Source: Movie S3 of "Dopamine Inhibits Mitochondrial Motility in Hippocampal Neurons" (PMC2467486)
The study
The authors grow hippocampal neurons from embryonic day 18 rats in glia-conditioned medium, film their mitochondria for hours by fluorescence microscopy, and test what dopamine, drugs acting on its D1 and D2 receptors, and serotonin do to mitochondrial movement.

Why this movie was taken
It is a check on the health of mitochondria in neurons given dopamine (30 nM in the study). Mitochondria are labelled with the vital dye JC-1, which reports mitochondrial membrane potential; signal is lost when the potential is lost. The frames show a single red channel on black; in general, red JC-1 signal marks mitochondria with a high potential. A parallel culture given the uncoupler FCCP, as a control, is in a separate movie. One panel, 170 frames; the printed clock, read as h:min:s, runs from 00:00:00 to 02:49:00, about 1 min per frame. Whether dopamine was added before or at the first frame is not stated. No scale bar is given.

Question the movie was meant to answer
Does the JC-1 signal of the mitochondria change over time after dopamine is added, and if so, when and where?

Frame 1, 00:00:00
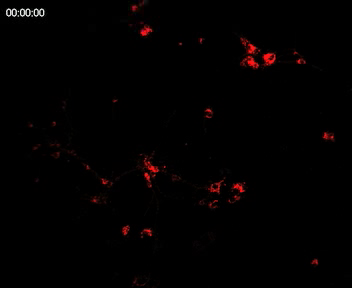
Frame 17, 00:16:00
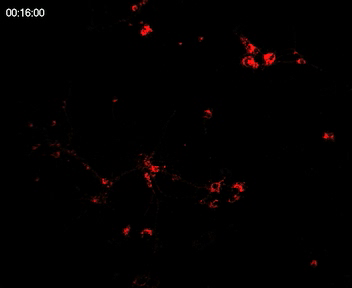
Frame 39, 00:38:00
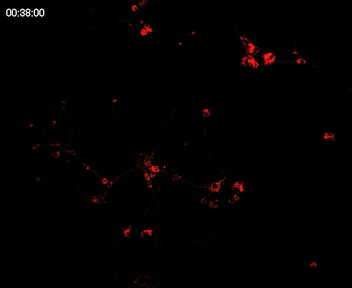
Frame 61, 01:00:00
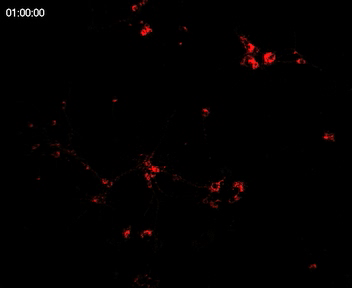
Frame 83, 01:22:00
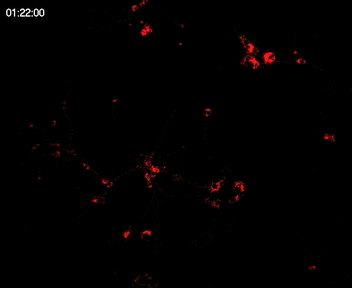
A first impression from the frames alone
A soma rocks and loses most of its JC-1 signal while mitochondria in its own process stay in place and visible. Seen: the somatic mitochondria pass from ring to filled crescent, small ring, two caps and small clumps, and the soma shifts back and forth. The faint mitochondria in the process remain almost fixed and stay visible to the end, although the soma falls to about a fifth of its start. Inference: soma and process may differ in potential, or a loosely attached soma may be rounding and leaving focus above an attached process. If potential is the cause, decline begins in the soma while the process is spared, which is not what a uniform uncoupling would predict.

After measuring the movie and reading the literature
One swaying cell body fades, its process doesn't
In a film presented as showing stable mitochondria in dopamine-treated neurons, one isolated round cell body sways and loses about 70-80% of its red JC-1 signal over 2.8 hours, while two faint mitochondria in the thin process beneath it keep about 85% of theirs; this is one cell out of one that could be tested, and the cause is not shown.

Whether this cell loses mitochondrial potential cannot be tested with the film: there is one colour, no z-stack, no death marker and no vehicle control. What can be said concerns red JC-1 light in one cell.

That cell is an isolated round body in a film its authors offer as evidence of stable potential. Its ring of mitochondria dwindles to two caps, and its signal falls to 0.21 of the start above threshold, or 0.32 with no threshold. The loss is nearly linear and does not reverse, although the body swings over about 6 pixels while the field drifts 0.4.

The process below changes much less. Its strip ends at 0.99 of the start and its two trackable beads at 0.86 and 0.85; even the harshest measure, a fixed box on a bead that shifts slightly, gives 0.61. The beads are not all fixed: one moves about 5 pixels away from the soma. A lower isolated spot is set aside because the codec often held it unchanged. The neck follows the soma at the top and hardly moves 8 pixels lower, as if the body pivots on an anchored process.

Dim spots can be seen to fade: similar spots fall to 0.25 under FCCP, and four do so in this film. Under FCCP soma and process both collapse, so uniform uncoupling does not fit cell A. The order of loss is not diagnostic, however, since FCCP cells split 11 to 10.

The pattern is not general. Three of 16 compact objects lose more than half of their signal; only this one has a process that can be followed. None of 14 other soma/neighbour pairs reaches half-loss soma-first.

A plain fade under a saturated display reproduces the soma's curve well except at the very end, and uniform defocus fits four times worse. That favours real dimming in one poorly attached cell, at about one half. It also removes my earlier argument for shrinkage. A shell rolling out of a thin image plane remains possible, because the Methods do not say how JC-1 was imaged, and bleaching contributes to the field-wide fall to 0.71. The soma ends 3.5 to 5 times brighter than the beads, so a higher potential in the process is not shown.

The paper reports no change, and Figures 3 and 6 show no JC-1 data. The nearest study opened follows potential loss in soma and neurite of injured retinal neurons. What is left is a single, modest exception to the label "stable".

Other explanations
1. Soma lifting or rolling so that less of its mitochondrial shell lies in the focal plane, process still in focus: about 30%. For: ring to two caps, sway, pivoting neck, steady field. Against: uniform blur fits poorly and there is no recovery when the soma swings back. Not excluded: optical sectioning or deconvolution of a tilting shell was not modelled, and the Methods describe only widefield EYFP imaging, not how JC-1 was imaged.
2. Field-wide bleaching or dye loss hitting the bright soma harder: about 15%. Field sum falls to 0.71, and soma-class spots fall more (0.64) than dim (0.72) or mid spots (0.89). Against as sole cause: bodies F and E keep 0.96 and 0.76.
3. Codec or display floor makes the beads look spared: about 5%. For: beads sit near the floor. Against: in S4 spots of the same starting brightness fall to 0.25, and in this same film four dim spots are seen to fall to 0.13-0.40.
4. Uniform uncoupling: does not fit this cell. Under FCCP both compartments collapse (0.25 and 0.22). Order there is not fixed: pooled dim spots fall earlier, but paired cells split 11 spots-first, 10 soma-first, 1 tie, so soma-first order by itself is not diagnostic.
5. The process belongs to another cell: unlikely given the graded neck motion, not excluded.

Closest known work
Nearest: PMC10832163 (opened, passages). Rat retinal ganglion cells injured with ethanol; TMRM potential loss followed in soma and in neurite, and membrane death signal (PS exposure) starting in neurites in 78% and in soma in 22%. Same: live, compartment-resolved neuronal injury that can start in the soma. Differs: cells, dye, known toxin; potential loss seen in both compartments. Left as new: one tethered, swaying soma losing red JC-1 while its process loses little.
PMC2467486 (source, opened): same film, read as stable.
PMC3587568 (opened, passages): cultured rat hippocampal neurons, TMRM oscillations local to cell body or neurite, and citation of illumination-induced oscillations followed by irreversible loss. Differs in dye and in having no swaying soma.
PMC11726714 (opened, passages): cites more hyperpolarised distal neurite mitochondria than in the soma; not a time course of loss.
PMC8314181 (opened, passages): JC-1 ratio in SPG11 motor neurons; not time-lapse soma loss.
PMC9915495 (opened, passages): fission runs from axon to soma after axotomy, the opposite order.
No paper found shows this exact picture; 10 title/abstract searches only.

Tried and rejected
Shrinkage inferred from area falling before peak (my first reading): withdrawn, because a plain fade under a saturated display gives the same curve.
Field drift: 0.4 px.
Uniform defocus of the soma: poor fit.
Tilt of focus or light across the field: a plane over 48 spots explains 20% of variance, more loss towards the right; may contribute, not enough.
General soma-first rule: not found. 14 pairs, median end values 0.71 (soma) and 0.66 (spots), differences -0.31 to +0.33, 0 soma-first, 5 spots-first, 9 ties. Cell A was itself missed by that automatic segmentation.
Soma brightness following its sway: no.
Second case in B or C: untestable, no dim spots nearby.
Fixed-box bead sums (0.66, 1.45, 0.97; 0.61 for bead 1): replaced by tracked sums because beads 1 and 2 move.

